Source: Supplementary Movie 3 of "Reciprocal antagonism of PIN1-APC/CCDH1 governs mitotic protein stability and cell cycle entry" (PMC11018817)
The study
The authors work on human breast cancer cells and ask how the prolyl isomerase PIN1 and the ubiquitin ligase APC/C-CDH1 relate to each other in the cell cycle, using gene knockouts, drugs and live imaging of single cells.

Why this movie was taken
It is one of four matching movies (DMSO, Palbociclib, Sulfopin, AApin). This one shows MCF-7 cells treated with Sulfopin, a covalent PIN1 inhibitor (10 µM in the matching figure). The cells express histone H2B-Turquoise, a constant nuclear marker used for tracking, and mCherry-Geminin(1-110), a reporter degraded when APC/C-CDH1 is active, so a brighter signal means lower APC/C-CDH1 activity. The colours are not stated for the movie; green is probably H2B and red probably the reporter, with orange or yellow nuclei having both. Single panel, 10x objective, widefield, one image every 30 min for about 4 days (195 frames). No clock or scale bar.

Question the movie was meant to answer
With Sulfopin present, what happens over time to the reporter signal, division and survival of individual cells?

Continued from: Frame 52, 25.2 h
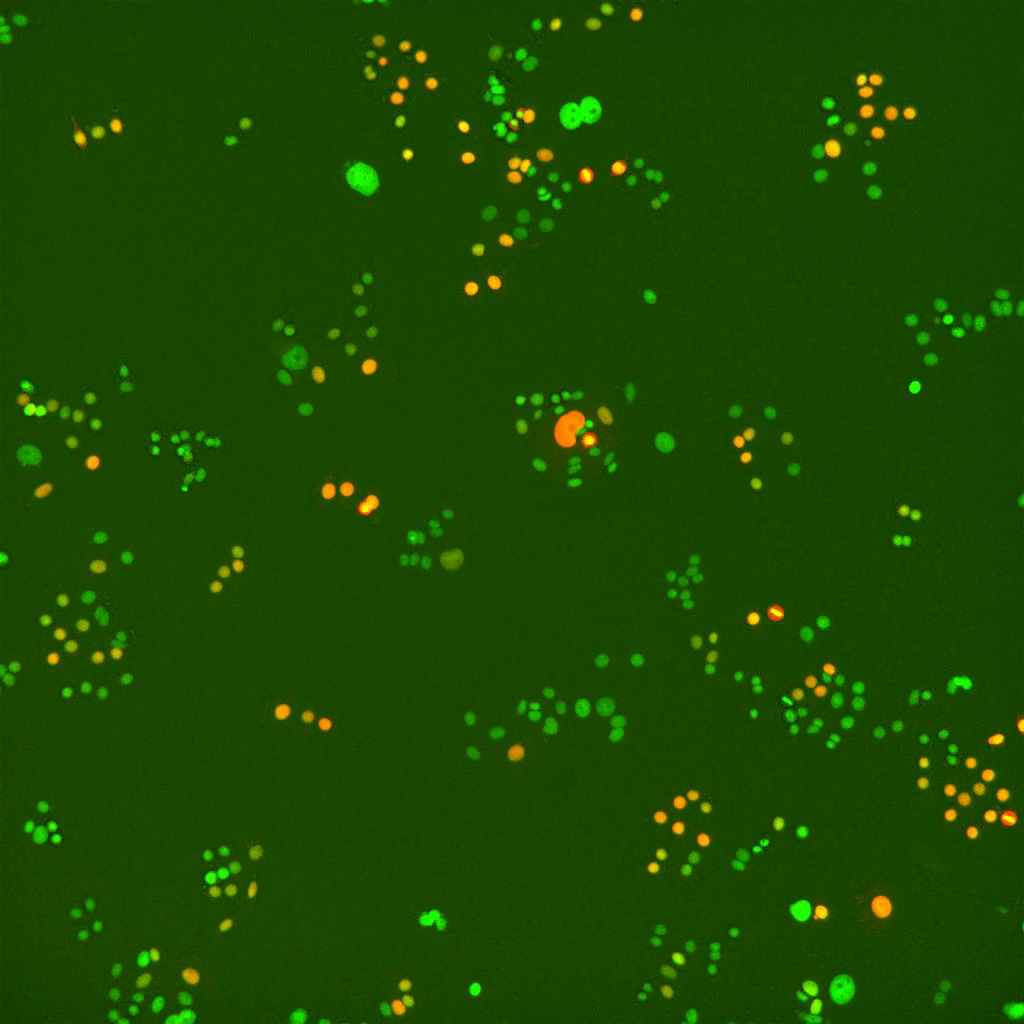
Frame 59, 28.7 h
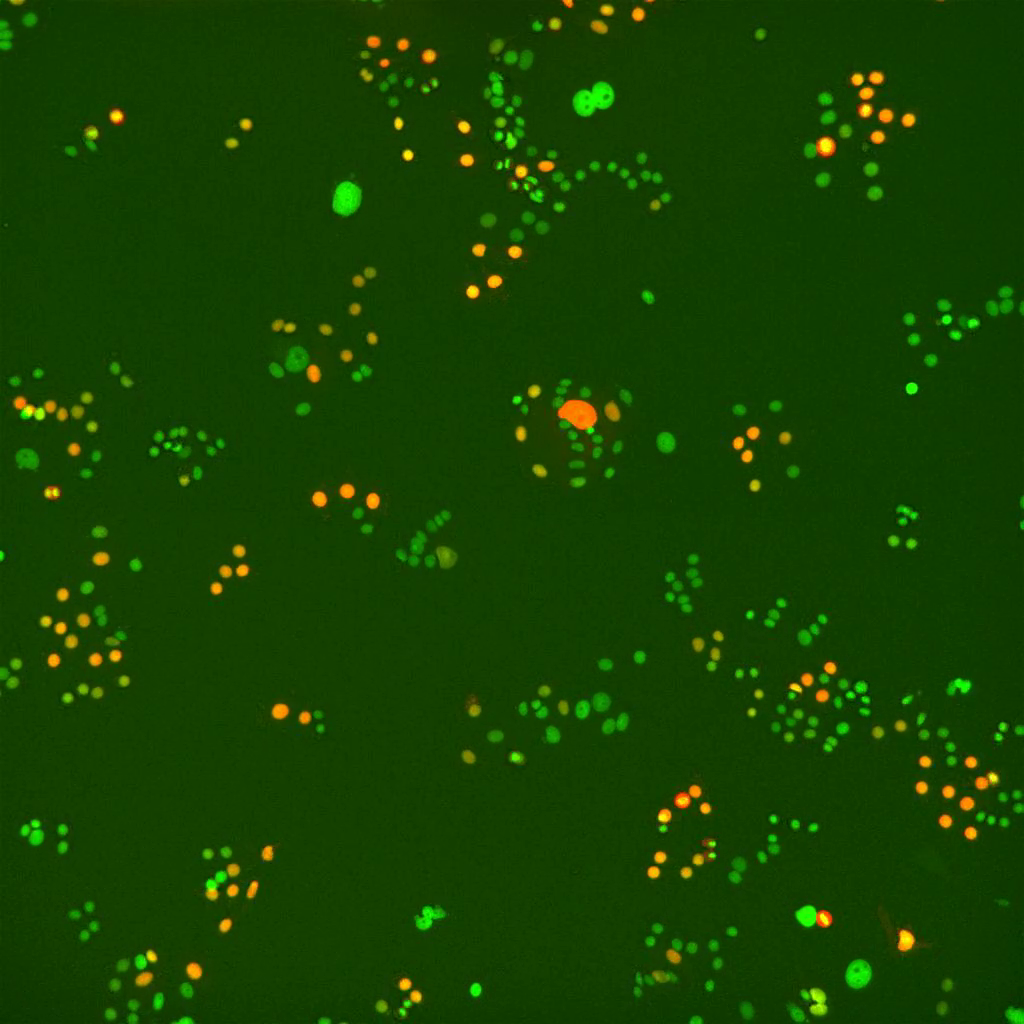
Cells keep completing mitosis in the first hours after probable Sulfopin addition, and the mitoses that were pending have resolved. By 25.7 h the mitotic cell in the quartet has left two small reporter-low nuclei, while the one beside the giant nucleus is in anaphase, its reporter gone by 26.2 h. Spindle-checkpoint release and APC/C reactivation therefore still work. Below the large-nucleus pair, two neighbours divide in turn, at 25.7 and 26.7 h, after mitoses of unremarkable length. Both cells right of centre divide too. In the lower-right colony several cells go through metaphase and anaphase without any reporter, so a reporter-silent subset is cycling alongside the visible one.

Elsewhere APC/C-CDH1 is switching off. The left colony that divided around 15–18 h is now largely reporter-positive, as are several small neighbours of the giant nucleus, so many daughters born in the movie have probably entered S, some of them before drug arrived.

At lower right, a large reporter-positive cell pulls its body in and moves from about 26.2 h, trailing reporter-filled processes while its nucleus stays intact. It may be rounding toward mitosis or under stress. General survival looks intact.

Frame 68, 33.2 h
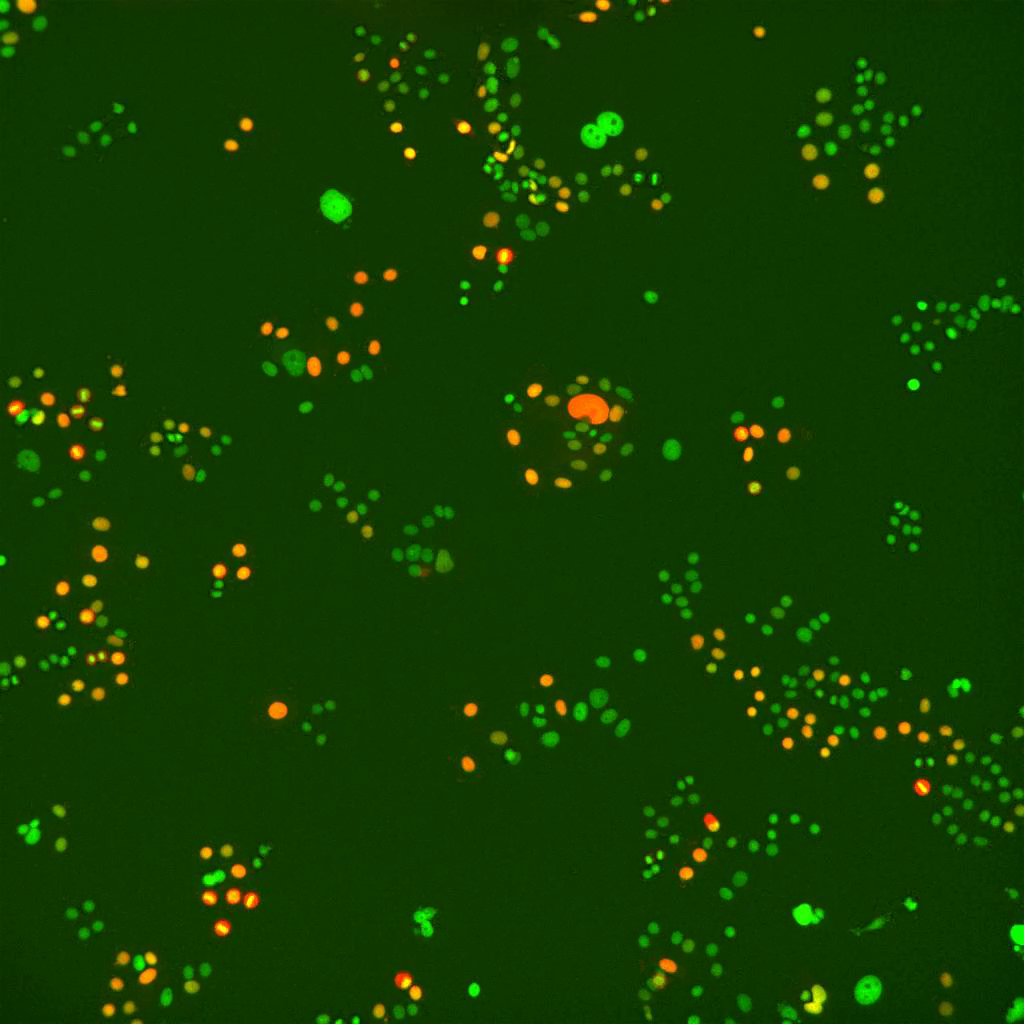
Cells are still completing cycles some 8 h after probable Sulfopin addition, and one lineage is now probably starting its third S phase of the movie. In the large-nucleus family at upper right, the six cells born around 21–24 h are gaining reporter, so APC/C-CDH1 is switching off again after about 9–11 h. Most of their reporter-positive island neighbours, born near 13 h, have divided into small reporter-low nuclei, a cycle of roughly 17–20 h.

The quartet left of centre finishes dividing: its last three cells pass through reporter-filled mitoses between about 29.7 and 32 h. The pair probably born there at 25.7 h is already regaining reporter, suggesting a G1 of about 6–7 h. Clustered metaphases in the lower-left colony show related cells still roughly in step.

The ragged cell at lower right rounds up by 29.7 h and stays reporter-filled for about an hour. At 31.2 h its reporter falls as the chromatin separates into two joined masses, leaving two irregular reporter-low products by 33.2 h. It was entering mitosis, not dying, and APC/C acted, but segregation looks faulty. There is no widespread loss.

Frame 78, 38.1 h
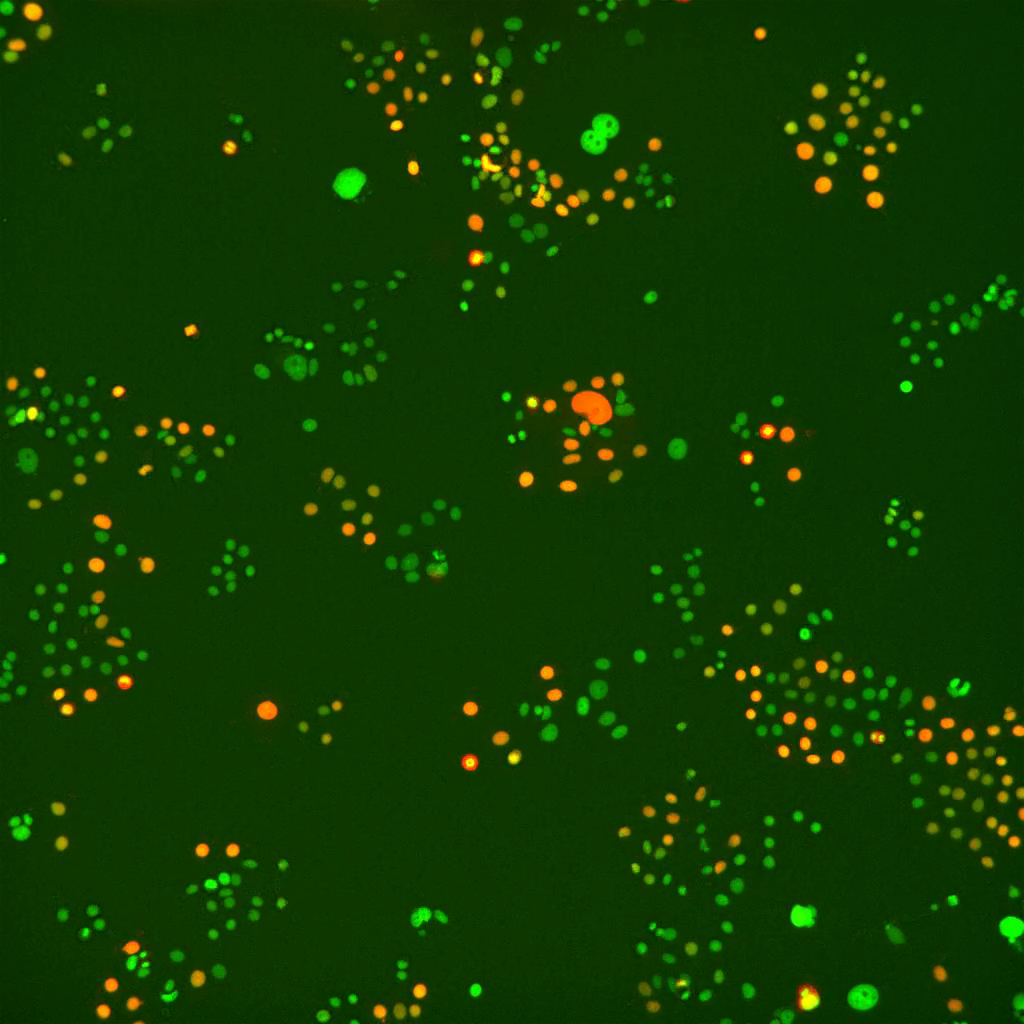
The cells again show both halves of the APC/C cycle, running almost in step within families, about 9–13 h after probable Sulfopin addition. In the colony up and left of the central giant cell, about ten reporter-positive cells pass through mitosis one after another between roughly 34 and 38 h. Most individual mitoses last only a frame or two, leaving small reporter-low nuclei. The four related cells farther left finish by 35.6 h as about eight reporter-low nuclei. Geminin destruction at mitotic exit is therefore still quick and complete.

The opposite switch is spreading too. In the upper-right island, many small cells from the last round of divisions gain reporter within about 5–9 h, as do the colony at lower right and the small neighbours of the giant nucleus. They are probably entering S.

The right-edge colony stays dark for a different reason. It has roughly doubled since the start, from about nine nuclei to seventeen, without one of its cells turning reporter-positive, so it is probably a clone that does not express the reporter and its darkness says nothing about G1. The giant nucleus keeps its reporter without dividing. I see no wave of death.

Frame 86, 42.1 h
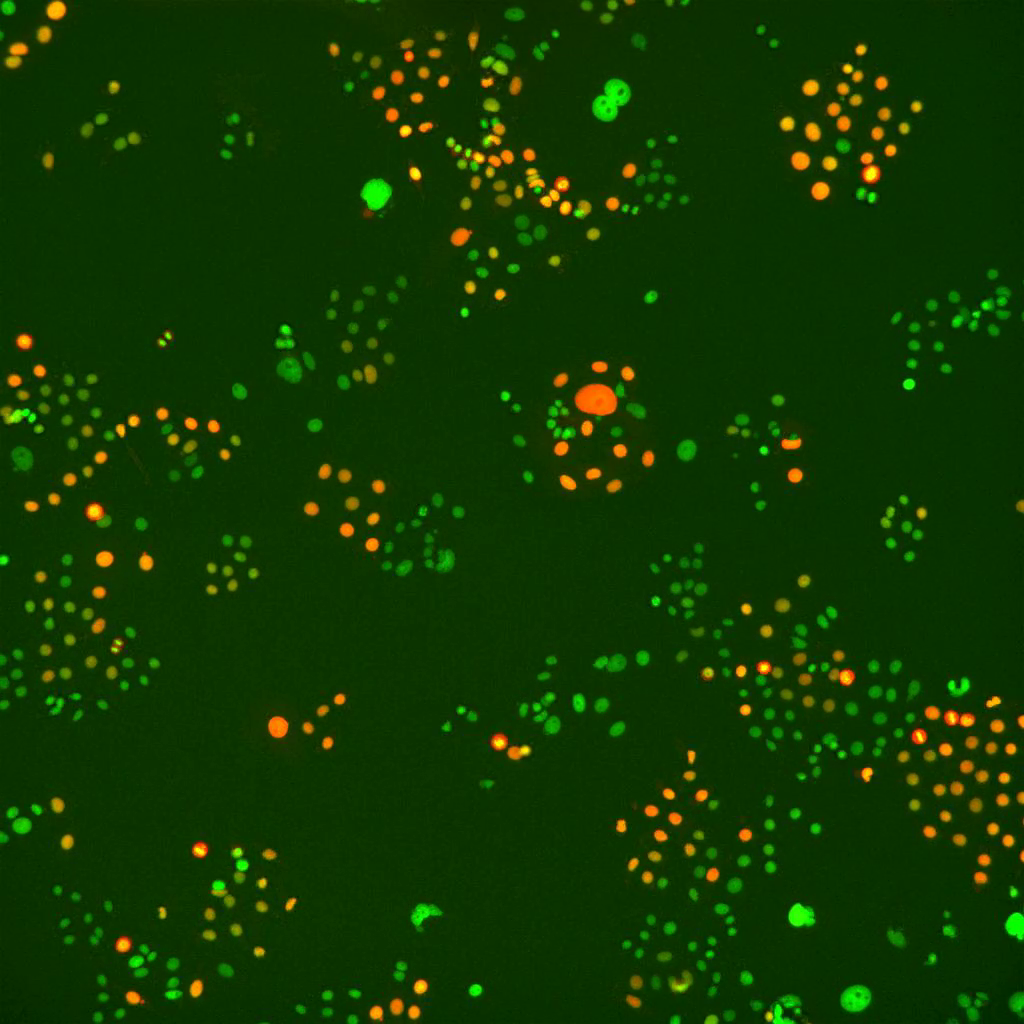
The cells are switching APC/C-CDH1 off across whole families, while others reach mitosis and destroy the reporter again. The roughly eight related cells far left that finished dividing by 35.6 h are now gaining reporter, as are some in the colony that divided at 34–38 h. They have probably entered S after a G1-like interval of about 4–8 h. The cells left of centre, intermediate at 38 h, have become strongly positive. About 44% of nuclei now carry reporter, so some 16 h after probable Sulfopin addition most cells still pass the G1/S switch.

At the other end of the cycle, a cell beside the central giant nucleus rounds up by 38.6 h, stays reporter-filled at 39.6 h and leaves two reporter-low nuclei by 40.1 h. An isolated cell at left is in anaphase at 42.1 h with its reporter mostly gone, and mitoses appear among the reporter-bright cells of the lower-right colony.

The right-edge colony adds a few small new nuclei while staying dark, again as expected of a dividing clone that lacks the reporter. The giant nucleus remains undivided. I see no widespread death.

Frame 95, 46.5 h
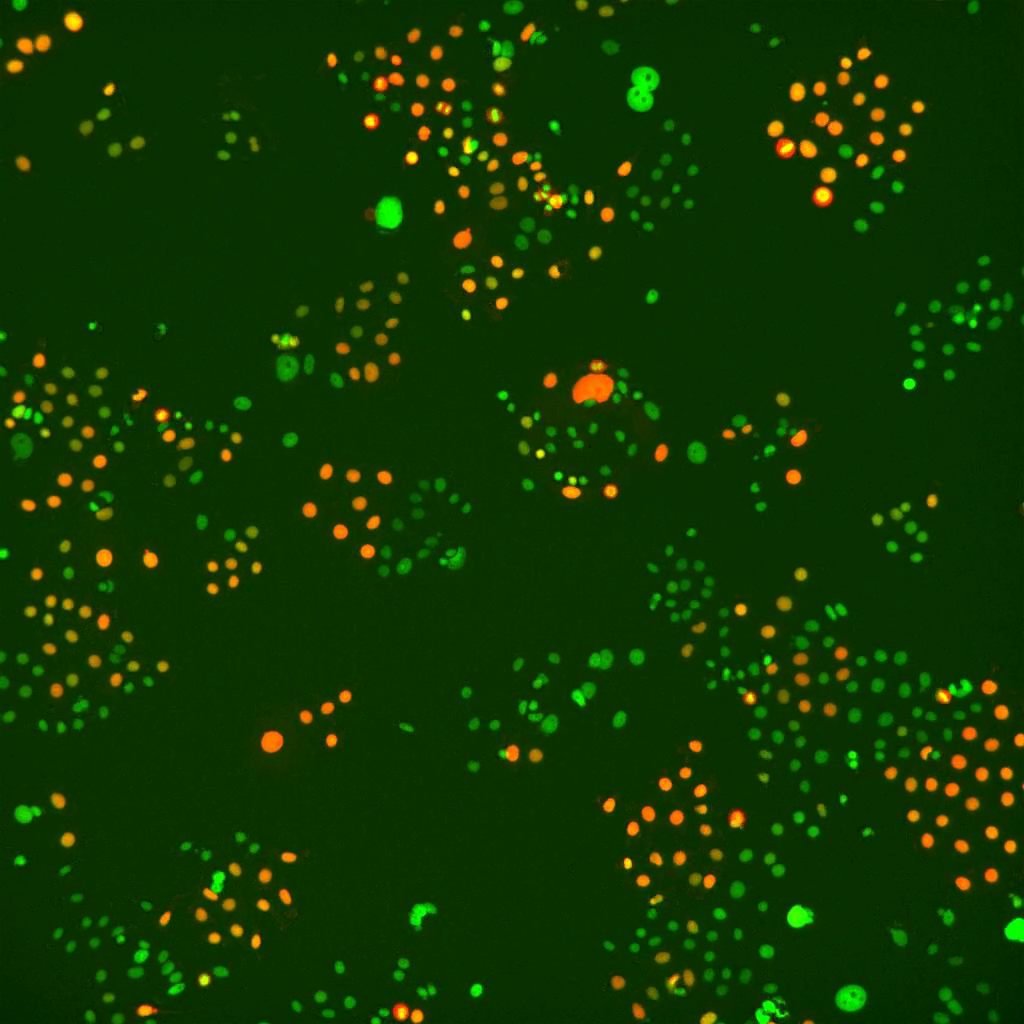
The cells around the central giant nucleus now reach mitosis as a family, switching APC/C back on one after another, about 20 h after probable Sulfopin addition. Of roughly a dozen reporter-positive neighbours, two below and one to the upper right are in mitosis at 42.6 h, one just beneath the giant nucleus follows at 43.5 h and one to its left at 44.5 h. Most leave reporter-low daughters within a frame or two. The cell above takes longer, from 45.0 h to apparent anaphase with fading reporter at 46.5 h. The giant nucleus stays positive and undivided.

In the upper-right island, two large-nucleus cells hold reporter-filled mitoses from 45.0 to 46.5 h, longer than the small cells. Perhaps extra chromosomes slow their alignment. They were probably born at 21–24 h, so some lineages are reaching the end of a second full cycle.

Reporter keeps rising in the far-left eight and the 34–38 h daughters, probably in S phase. The right-edge colony stays dark, which is uninformative in a clone that divides without reporter. Survival looks intact.

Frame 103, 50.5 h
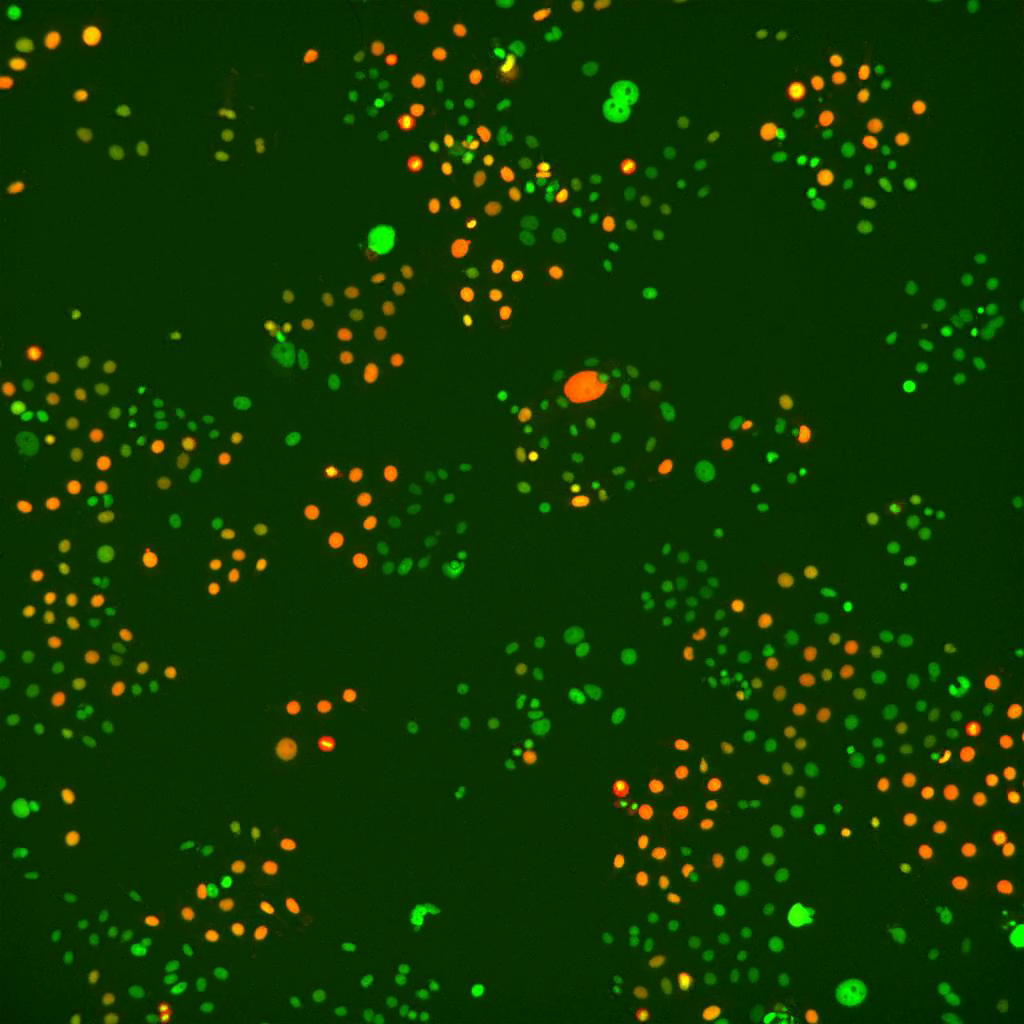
Most cells still clear Geminin by dividing, but two probably do so without mitosis, about 25 h after probable Sulfopin addition. In the isolated pair at left, one reporter-positive nucleus dims over about 3 h from 48 h and becomes a single reporter-low nucleus of similar size, with no rounding or daughters. The large nucleus beside the small cells at lower left starts dimming at about 50 h, while a neighbour holds a normal reporter-filled metaphase. In other p53-competent cells, heavy DNA damage in G2 lowers EMI1 through p21 and switches on APC/C-CDH1 early, leading to cell-cycle exit (PMC5007458). That may be happening here, though nothing yet links it specifically to Sulfopin.

Ordinary division continues. In the upper-right island, the two slow large-nucleus mitoses resolve by about 48–48.5 h, so their spindle delay was temporary, and roughly half the island is now reporter-low. The last cells around the giant nucleus divide, and one small nucleus passes across it, so that apparent hole was probably overlap.

The reporter-silent right-edge colony has stopped adding nuclei since about 44 h, so its divisions may be slowing too. I see no widespread death.

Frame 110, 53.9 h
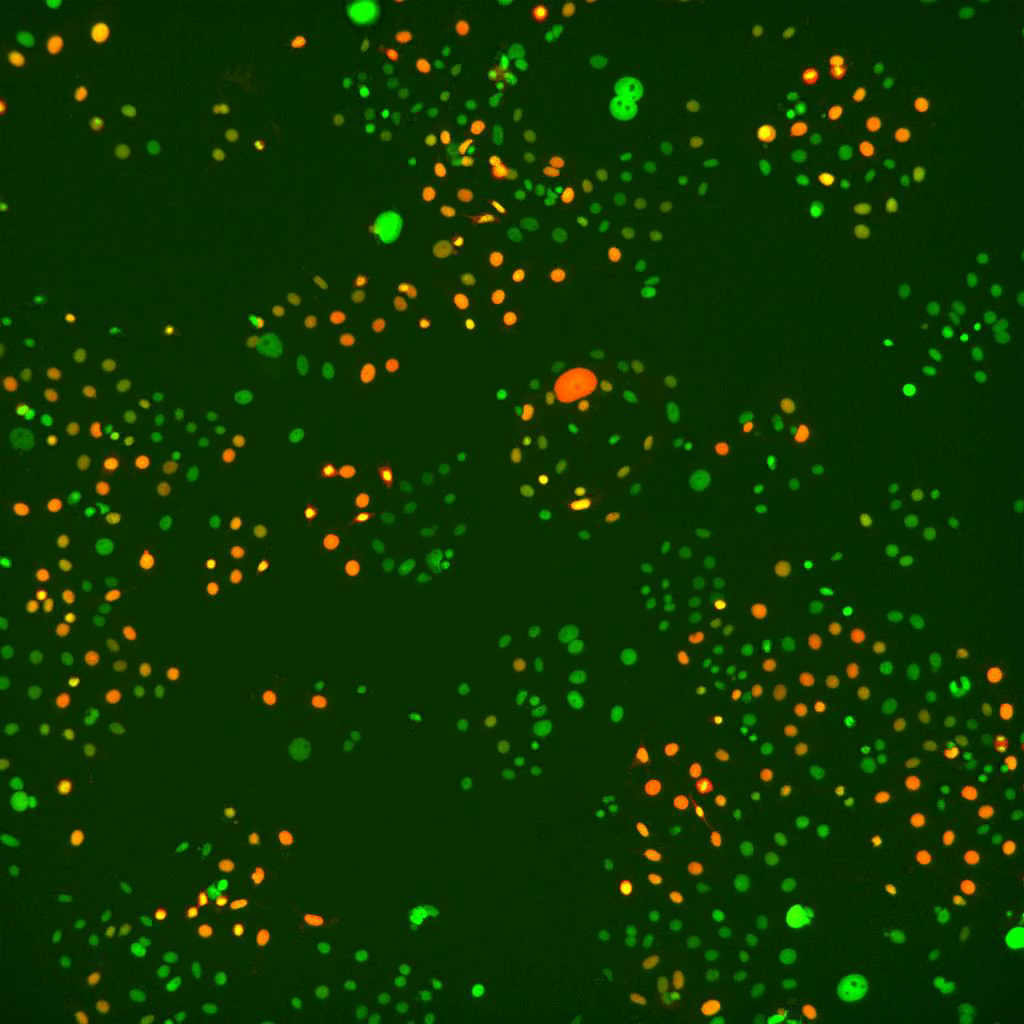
Cells now leave the ordinary reporter-positive state by three routes. Many still divide: right of the giant nucleus, one cell holds a reporter-filled mitosis at 51.0–51.5 h, separates its chromatids at 52.5 h and leaves reporter-low daughters.

Others lose Geminin without dividing. The large nucleus at lower left finishes dimming over about 3–4 h and stays a single nucleus of similar size. A large one in the upper colony starts the same way at about 53.4 h. This slower loss, with no rounding, supports premature APC/C-CDH1 activation in G2, perhaps favoured by polyploidy.

New here, reporter-positive cells in several colonies shrink into compact, H2B-bright nuclei with spiky, reporter-filled bodies, clearest in the group left of centre and in the upper colony. Such cells triple within this interval to about twenty, while the DMSO movie has one at most, so this first clear difference is probably a Sulfopin effect, appearing some 26–29 h after probable addition. Some hold that shape for over an hour without rounding or dividing, so stress or early death is likelier than mitosis.

Daughters around the giant nucleus regain reporter, probably entering S. The right-edge colony adds no nuclei.

